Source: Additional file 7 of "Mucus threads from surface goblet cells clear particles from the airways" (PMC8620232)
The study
The authors examine the origin, structure and transport of different kinds of airway mucus, using live tracheal explants from newborn wild-type and CFTR-null (cystic fibrosis) piglets and from weaned pigs, together with electron microscopy and bronchoscopy.

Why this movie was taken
It is a particle-clearance test on a live explanted trachea from a newborn wild-type piglet. The airway was opened, pinned with its mucosal surface up, kept moist with oxygenated buffer at 37 °C and tilted 20 degrees with the head (cephalad) end uppermost, so that excess liquid drains off. Activated charcoal particles (black) were added to the surface; normal mucus is transparent, and no stain is mentioned for this movie. Single-panel, low-magnification time-lapse through a stereo microscope. The recording covers 5 min, played at 16 times normal speed. No clock or scale bar is visible in the frames supplied, and which edge of the image is the head end is not marked.

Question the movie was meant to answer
How do charcoal particles placed on the airway surface become distributed and move over time, if at all?

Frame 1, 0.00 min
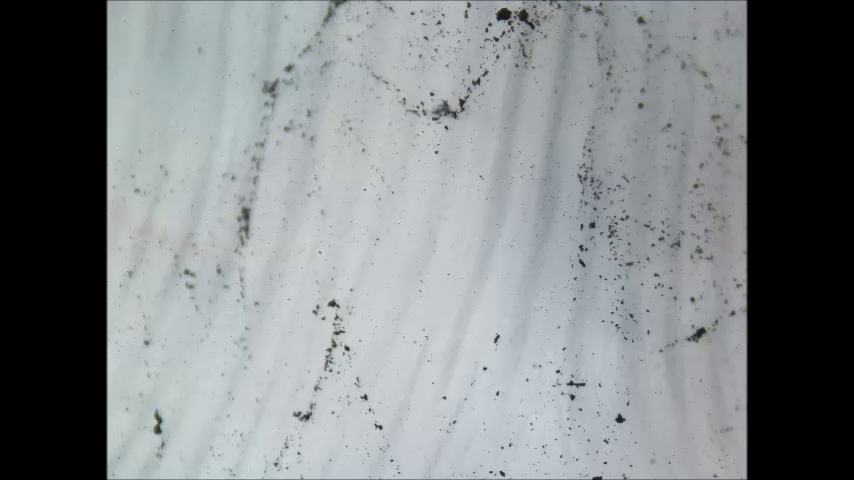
The tissue is the living inner lining of a newborn pig trachea, and it works as a particle conveyor. In pig airways generally, ciliated cells beat in a thin liquid layer and drive mucus toward the larynx. Surface goblet cells secrete both MUC5AC and MUC5B, while submucosal glands extrude bundled MUC5B strands [PMC10022022], which become coated with goblet-cell MUC5AC [PMC5596833]. CFTR-dependent chloride and bicarbonate secretion hydrates the mucus and helps it unfold and detach; this wild-type piglet should have that function. Charcoal makes otherwise transparent mucus traceable, testing whether particles travel singly, with a continuous layer, or on discrete strands. Because the head end is tilted up, cephalad transport would have to work against drainage.

At the start, the charcoal is already unevenly distributed: clumps and grains form broken files and a sagging, garland-like arc, while the mucosa between them carries only sparse fine grains. Such beaded lines suggest that grains are caught on unseen mucus strands. Some files run roughly with the broad, shaded striations of the mucosa, probably folds, so settling in grooves or alignment by draining liquid could also contribute; the arc crossing the striations fits grooves less well. A single frame shows neither ciliary beating nor transport, so whether linked grains move together remains to be seen.

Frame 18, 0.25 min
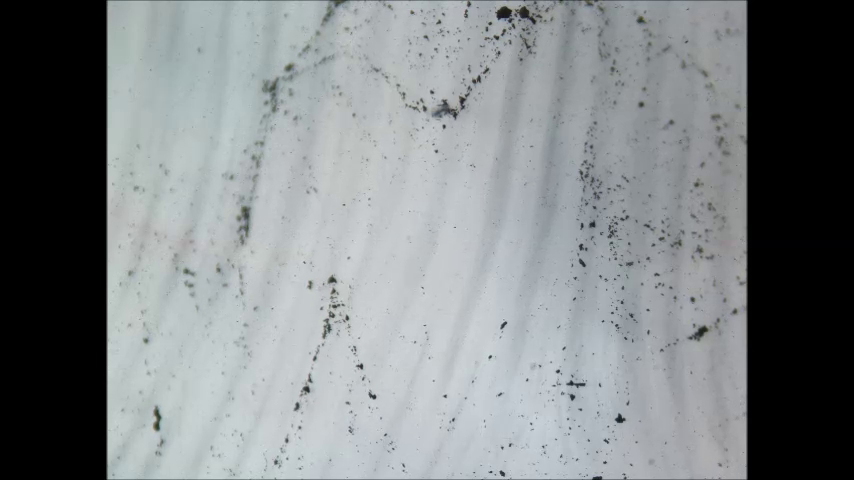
The airway surface is now carrying charcoal in two opposite directions. The inverted-V file advances apex first toward the arc, crossing the mucosal striations at about 25 degrees rather than following them. Its grains largely keep their order, and a bent clump on one trailing limb is drawn into line, as if pulled along a flexible thread. This supports unseen mucus linking the grains and weakens simple settling in grooves, at least for this file. The arc's lowest clump and the dense clumps of the flank files barely shift, while the arm of the arc nearer the V creeps about a quarter as far as the apex. A beaded line fills in between that arm and the nearest flank file, and loose clumps close on the flank's upper dense clump, so slow or tethered mucus is probably catching passing grains.

Fine grains in the V's lane move the V's way, much faster than it. Beyond the V, in the gap to the nearest flank file and outside that file, separate fine grains stream the opposite way at about the V's own pace, passing stationary charcoal. They are probably carried in free liquid. Gravity drainage can account directly for only one of these directions, so the other needs a different drive. Ciliary beating is the likely motor for the linked mucus, but cilia are not resolved and the head end is unmarked.

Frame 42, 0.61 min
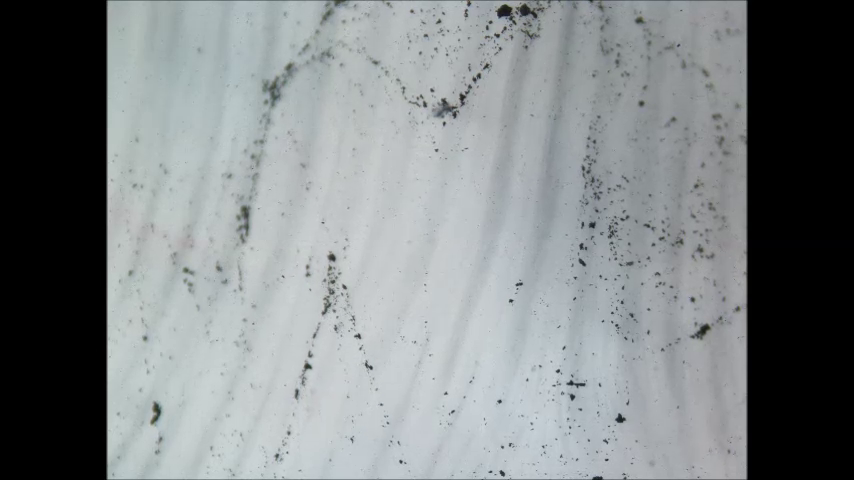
The airway surface is moving charcoal at several speeds and still in two directions. The V-shaped file creeps on toward the arc at about two-thirds of its earlier pace, but a loose cluster of fine grains between its limbs travels about four to five times as far and nearly catches the crook below the apex. Isolated clumps on the central mucosa cover about twice the V's distance. The arc's lowest clump, the flank files' dense clumps and several large clumps nearby hardly move, and some stalled clumps sit among smaller grains, so local adhesion or attachment matters as well as size. In other piglet explants, large particles move mainly when mucus strands pull them, whereas small ones can clear without strands [PMC13345036], which fits this contrast.

Beside the V and beyond the nearest flank file, fine grains keep running the opposite way, now slightly faster than the V. Free liquid and linked mucus are therefore moving independently there.

The V also deforms: one limb's grains slightly outpace the apex, whereas the other limb's far end lags and that limb lengthens. This suggests extensible mucus strands, probably pulled by ciliary beating or flow and held back at their trailing end. Slow or tethered mucus could thus collect faster grains from behind. Ciliary drive remains an inference.

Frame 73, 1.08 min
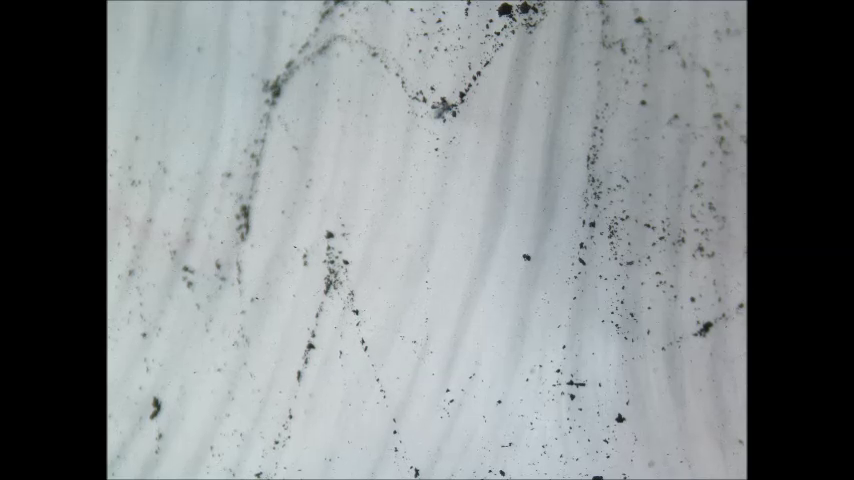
Slow mucus is now visibly collecting charcoal from behind, as the earlier notes suggested. The fast fine grains between the V's limbs reach its crook, slow abruptly to about the V's own pace and then travel with it. This points to retention, probably by sticky or entangling mucin, rather than chance overlap. A later clump follows up the same lane at about four times the apex's speed and has not yet arrived. On the central mucosa, two clumps also meet and continue as one aggregate, showing that speed differences can bundle particles.

The V itself has slowed to about half its starting pace, while the fine grains streaming the opposite way beside it have not, and now run nearly twice as fast as the apex. The slowing therefore looks local to the linked mucus, probably from rising load, stretch or tethering, rather than a general loss of flow.

The arc's lowest clump stays fixed, but the neighbouring arm and shoulder keep creeping the same way as the V, and the sag begins to sharpen around the fixed point, as expected if a flexible strand is pulled against a tether. The tether could be gland-duct attachment or surface adhesion; neither is resolved. Several large clumps remain stalled nearby. Ciliary beating is still the likely drive for the mucus, but without a marked head end its direction cannot be named.

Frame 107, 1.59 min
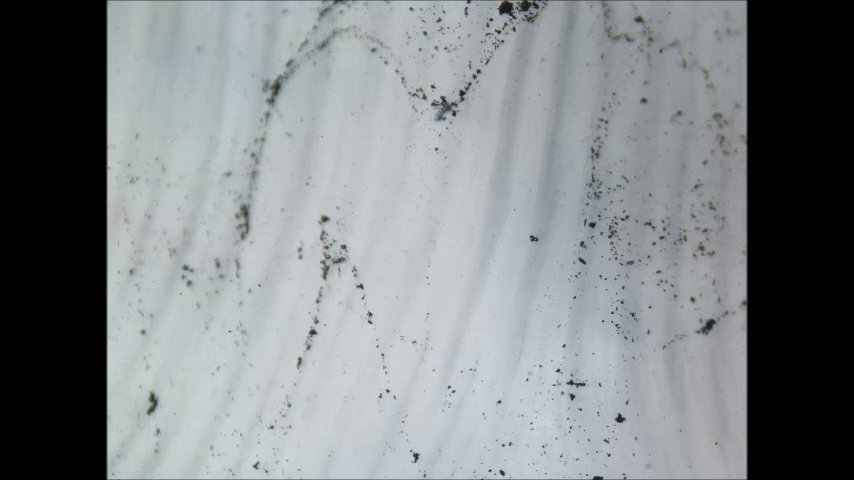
The mucus-linked file keeps moving toward the arc, but its parts now travel at clearly different rates. The limb nearer the central mucosa advances roughly half again as far as the apex, and grains farther down it gain even more, while a clump behind them lags and a gap opens. The other limb moves about with the apex. The file is therefore shortening in places and stretching in others, more like a flexible, partly tethered network than a rigid raft. Uneven ciliary traction or local adhesion is the probable cause.

The following clump seems to have reached the crook: its lane is empty and the compact knot has spread into a web toward the faster limb, again fitting capture by mucus. The aggregate formed on the central mucosa stays together but now only slightly outpaces the apex, so the earlier speed advantage has narrowed there. The arc's shoulder creeps on while its lowest clump holds, so the tether appears intact.

The apex is down to about a third of its starting pace, yet fine grains still stream the opposite way beyond the nearest flank file at more than twice that speed. They probably ride in liquid that the linked mucus does not follow.

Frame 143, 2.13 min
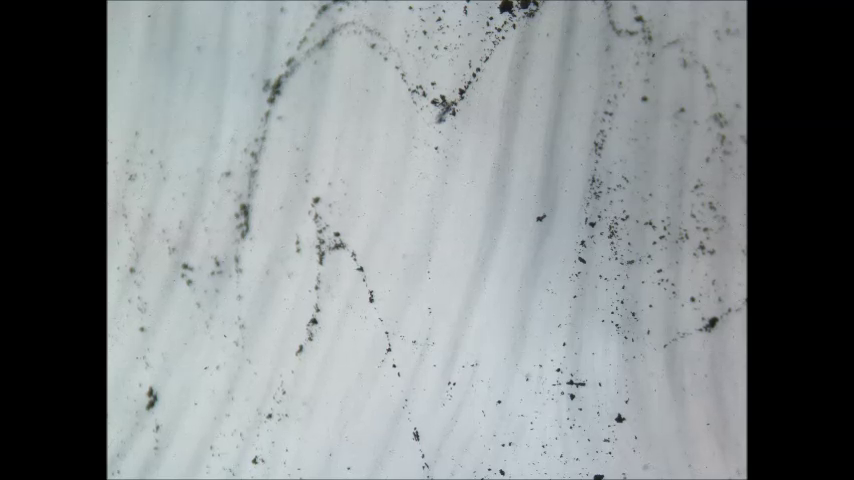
The mucus-linked file is still recruiting charcoal while it stretches. A loose grain beside the central limb moves abruptly up to that limb, several times faster than its neighbours, then slows to travel with it, which again looks like capture by sticky mucus. The clump behind now advances about as fast as this limb, so the gap has stopped widening.

The apex and central limb now advance at similar rates, while the crook and other limb lag. The captured web is drawn into a narrow peak with a crosslink between the limbs, consistent with a deformable mucus network under uneven traction or restraint. The apex slants more strongly toward the neighbouring flank file, well off the striations, whereas the central aggregate keeps closer to them.

That aggregate nearly stalls, then speeds up, suggesting transient adhesion and release, though locally varying ciliary drive could do the same. The arc's lowest clump stays fixed, and the arc has sharpened from a sag to a point around it. Fine grains beyond the nearest flank file still run the opposite way, fewer than at first but about twice as fast as the apex, so liquid and linked mucus remain uncoupled there.

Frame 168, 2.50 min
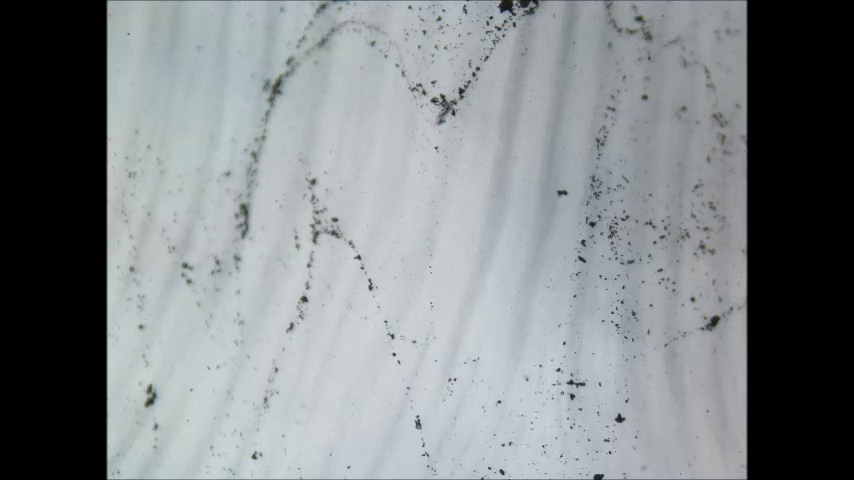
The mucus-linked file is being spread sideways as well as pulled forward. The limb farther from the central mucosa, which lagged before, now outpaces the apex by about a third and swings toward the flank file, while the central limb has slowed to roughly two-thirds of the apex's speed. Because the lead has switched between limbs, fixed differences in particle size or weight are a poor explanation. Changing ciliary traction, or transient adhesion and release of the strands, fits better. The crosslinked crook stays intact as it advances, again behaving like an extensible network.

Behind the faster limb, a loose group of grains is drawn into a narrow trail in line with it, probably along unseen mucus.

The central aggregate moves nearly twice as fast as the apex and now slants more steeply across the striations, toward the opposite flank file. The V and the aggregate are thus diverging from the central mucosa toward opposite flanks. In other piglet tracheas, charcoal on the dorsal wall moved cephalad and outward [PMC5596833], so a diverging mucus stream is plausible here, although tethered mucus could also divert them. The arc's lowest clump remains fixed.

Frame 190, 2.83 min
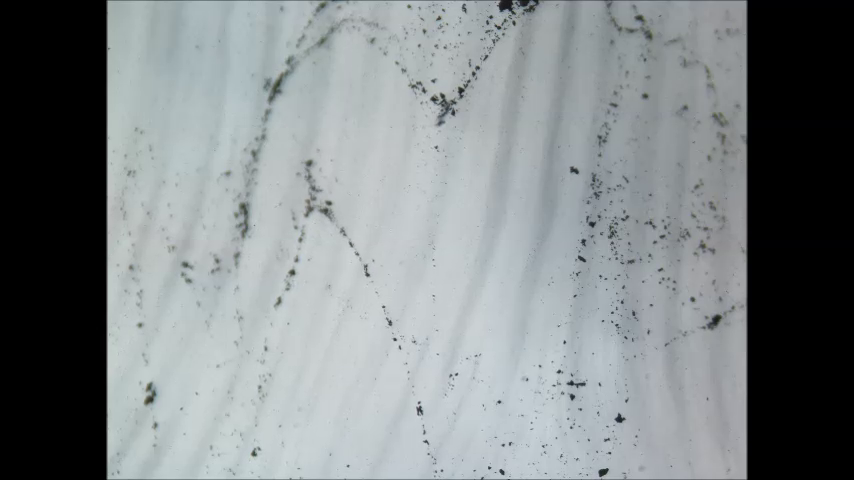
The mucus-linked file keeps advancing while it continues to spread. The outer limb still leads, its clumps moving about half again as far as the apex and swinging toward the flank file. The central limb covers only about two-thirds to four-fifths of the apex's distance. The outer side therefore shortens toward the apex while the upper central limb stretches and straightens. This is what an elastic strand does when one side is better driven or less restrained. The outer limb also closes on loose grains beside it, but whether they are bound is unclear.

A short row of fine grains next to the central limb stays put as the limb passes. Nearness alone therefore does not ensure capture, and these grains probably adhere to the mucosa or to static mucus. Uniform flow across the surface does not explain this.

The central aggregate advances about a third faster than the apex and slants toward the opposite flank file without reaching it. The arc's lowest clump remains tethered. The fine grains streaming the opposite way beyond the nearest flank file are thinning out, just as the V regains some of its lost speed; whether the two are linked is unknown. Ciliary drive of the mucus fits, but is not shown.

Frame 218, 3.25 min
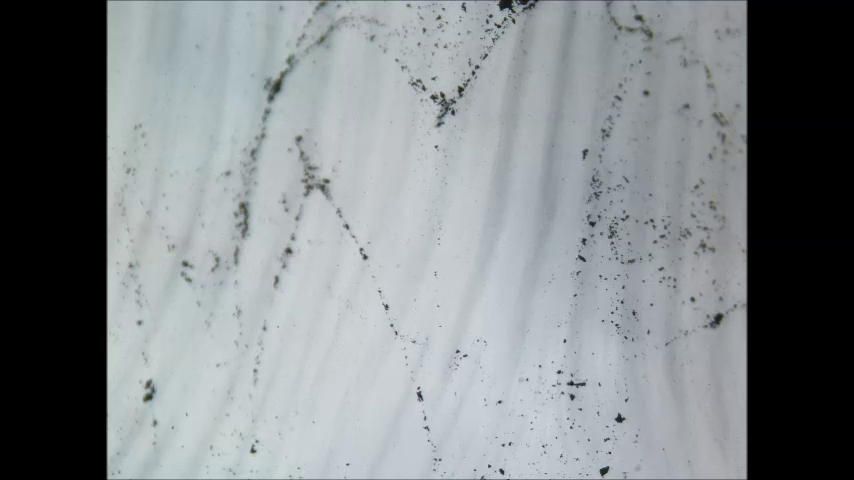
The mucus-linked file keeps advancing intact, but the lead has changed again: the apex and crosslinked crook move nearly together, the outer limb covers a little over four-fifths of the apex's distance, and the central limb about two-thirds. The central limb therefore stretches and straightens further. This repeated switching fits local changes in ciliary traction or strand restraint better than fixed particle weight.

The loose grains beside the outer limb now veer toward the flank file and the gap widens, so they are probably not bound to it. The short row beside the central limb stays exactly in place although the limb now touches it, so contact alone does not pick grains up.

A nearby small group does start to move. It had crept only slightly for three minutes and now covers about half again as far as the central limb. Its grains also rearrange, as if adhesion is giving way or a passing mucus strand has engaged them. In other piglet explants, large particles likewise sit still until strands capture them [PMC13345036].

The central aggregate turns lengthwise and nears the opposite flank file, now slower than the apex. The arc's lowest clump stays tethered.

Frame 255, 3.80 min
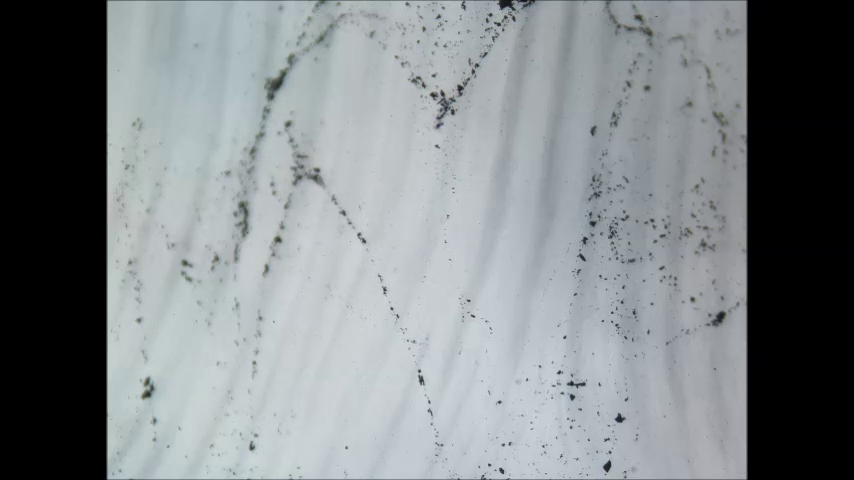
The mucus-linked file is still being pulled unevenly, and the stretch has moved to its peak. The apex slants toward the flank file and leaves the lagging crook behind, lengthening the link between them. The central limb has regained some pace, covering about two-thirds to four-fifths of the apex's distance. Diverging pull probably opens the V while the mucus holds together.

The limb slides past the short row beside it, whose grains still stay put, so they are probably stuck to the mucosa or to static mucus beneath the moving strand.

Less restrained charcoal moves faster, and in bursts. The newly freed small group surges at about 3.5 min, travels well over twice as far as the apex, spreads into a row and then slows. The central aggregate almost stops beside the opposite flank file until about 3.6 min, then jumps forward again and ends up having outpaced the apex slightly. Such stop-and-go suggests adhesion that yields under load, although locally varying ciliary drive could do the same. Fine grains also stream toward the arc's fixed lowest clump. Only a few grains still move the opposite way beyond the nearest flank file.

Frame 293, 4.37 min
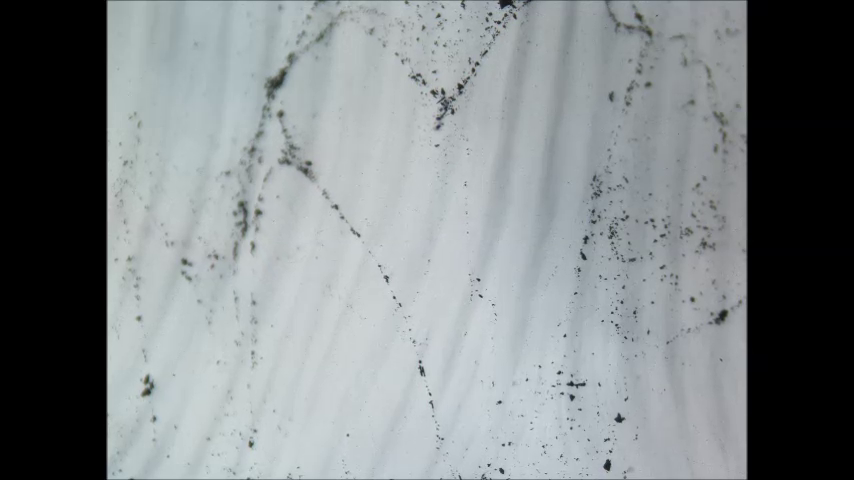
The mucus-linked file is now being pulled hardest along its outer limb. The limb's larger clumps travel two to nearly three times as far as the apex and draw up beside the flank file, whose dense clump hardly moves. The crook's outer edge also outpaces the apex, partly reversing the lengthening noted earlier. Farther down the central limb, clumps advance mainly along the striations while its upper part is drawn sideways, so the limb bows. Its tail lags, as expected of an extensible strand under uneven traction or restraint. Contact or fusion with the flank mucus cannot be confirmed.

The central aggregate runs at roughly three times the apex's speed. Beside it, the upper part of the opposite flank file also advances toward a fixed knot, so that file is mobile mucus in places, not uniformly stalled. The small group by the central limb moves on too, past stuck grains, while the arc's lowest clump holds. Local ciliary drive with tethering still fits; drainage remains unexcluded.

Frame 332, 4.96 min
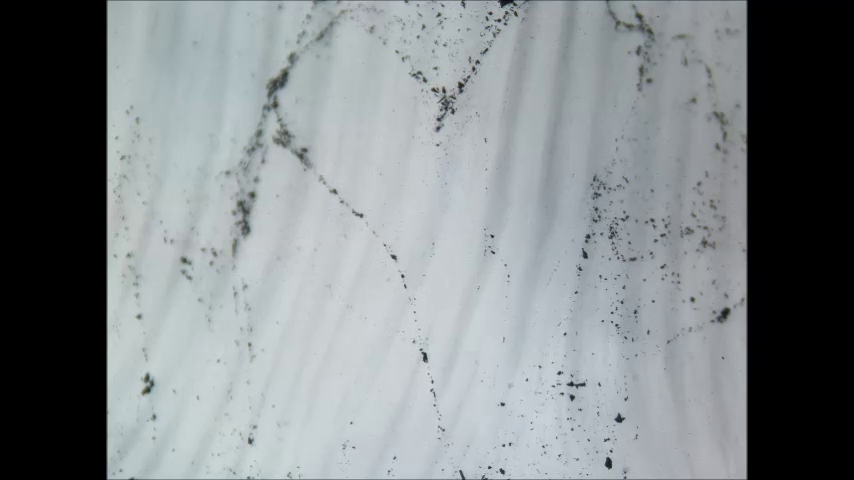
The mucus-linked file has drawn against the flank file, and faster mucus is piling up where other mucus is held. The apex now abuts the flank's upper dense clump and moves only about half as far as the outer side of the crook behind it, so the peak shortens, as expected of flexible strands meeting restrained mucus. The outer limb is no longer separable from the flank charcoal; lasting overlap suggests bundling, although fusion is not resolved.

The central limb's middle advances clearly farther than the dense clump near its tail, slanting toward the central mucosa, so the strand stretches between them without visibly breaking. The small group beside it moves about twice as far again, keeping its order, probably on its own thread.

The central aggregate has apparently joined the opposite flank file, whose upper charcoal gathers below its fixed knot. The arc's lowest clump still holds. Five minutes therefore show patchy transport by linked mucus with local retention, alongside an opposing stream of free fine grains that was strong at first and has almost gone. Two opposite streams cannot both be simple downhill drainage; ciliary drive of the mucus is likely, but which way is cephalad remains unmarked.

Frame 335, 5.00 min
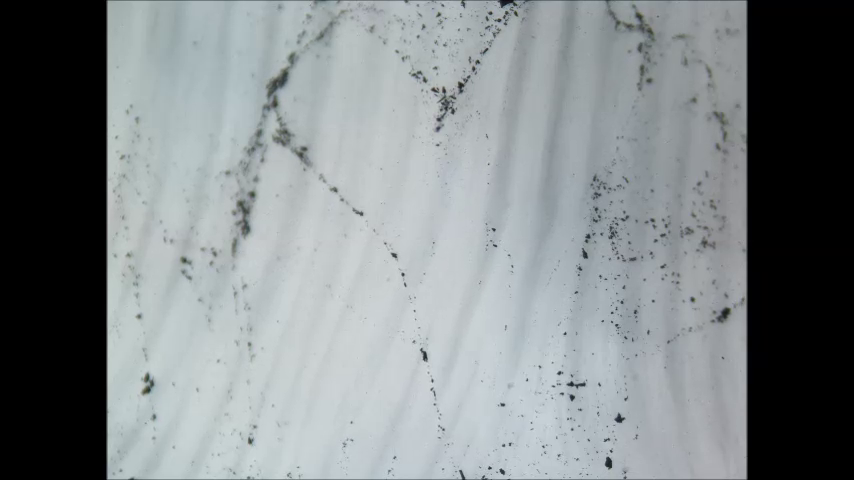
The mucus keeps its split between restrained and mobile parts over these last two seconds or so, with no new capture or breakage. The apex, the flank's upper dense clump and the arc's lowest clump hold, while clumps along the central limb edge forward only slightly.

The small group beside that limb moves roughly three to four times as far, along the striations, without changing order. Fine grains strung ahead of it advance similarly, which fits grains held on one unseen strand. A short chain of grains trailing the group moves at least as far and closes on it slightly, as if being drawn in behind it. Grains stuck beside the limb stay put, so transport is still local rather than a uniform sweep.

Uneven ciliary traction on linked, partly tethered mucus remains the likely explanation. The interval is too short to tell whether the apex is permanently held.

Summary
The airway surface carries charcoal as patchy, linked loads. Unseen mucus, probably goblet-cell and gland mucins, holds grains in files, and ciliary beating is the likely motor. Grains already lay in files and an arc at the start. By 1.08 min the inverted-V file had advanced apex first and faster fine grains had caught in its crook, while two clumps on the central mucosa had become one aggregate. Meanwhile free fine grains beside the V and beyond the nearest flank file streamed the opposite way; this counter-stream faded after about 2.8 min. The V slowed to about a third of its first pace by 1.59 min, sped up again to 3.25 min, then slowed as it reached the flank, while it stretched and opened and its faster limb changed repeatedly. The arc's lowest clump stayed essentially fixed as its arms crept on, sharpening the sag into a point. By 4.96–5.00 min the apex abutted dense charcoal in one flank file, and the central aggregate had apparently joined the other, leaving the mucosa between sparser. Mobile mucus therefore gathers particles and piles up where other mucus is held. This fits uneven traction on extensible, partly tethered strands, though cilia, strands and anchors are all unresolved.

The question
Largely answered. Charcoal becomes concentrated in files and bundles rather than evenly spread. The linked files and most mobile clumps move in one general direction at very different speeds, diverging toward both flanks; a minority of free fine grains moves the opposite way, mostly in the first half. The V file meets the flank file by 4.96–5.00 min. The central aggregate moves in stops and starts. The arc's lowest clump, parts of the flank files and several large clumps scarcely shift. This resembles other pig explants, where mucus bundles travel more slowly than the surface liquid and seem anchored at several points, probably by MUC5AC from goblet cells [PMC5596833], and where large particles depend on strands but small ones do not [PMC13345036]. The movie does not show whether the V travels cephalad, because the head end is unmarked. Opposite streams argue against drainage alone, since it can account directly for only one of them. Without a scale bar, absolute speeds cannot be given.

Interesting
1. Free fine grains run against the linked mucus at about the V's first pace (0.00–2.8 min) and do not slow when the V does. They may ride in draining or recirculating liquid while cilia drive the mucus. The opposite motion is clear, its cause a guess. Depth-resolved imaging of beads, with the tilt reversed or cilia inhibited, would test it.

2. The lead switches between the V's limbs (1.59, 2.50, 3.25, 4.37 min), and the central aggregate nearly stops twice and restarts. This could mean shifting ciliary traction or brief adhesion and release. High-speed imaging of ciliary beating beneath tracked grains would separate them.

3. The arc bends around a clump that holds for five minutes while its arms creep onward. A strand may be anchored there, at a gland duct or by goblet-cell mucin, or glued to the mucosa. I am fairly sure of restraint, unsure of the anchor. MUC5B and MUC5AC labelling with duct mapping, then cutting the strand nearby and watching for recoil, would help.

4. The central limb slides past stuck grains without collecting them (2.83–3.80 min), yet a nearby group that had barely moved for three minutes is set free at about 3.0 min and surges at 3.5 min. Mobile mucus may ride above a static layer and engage it only in places. This is a moderate-confidence guess; labelled mucins imaged in depth could test it.

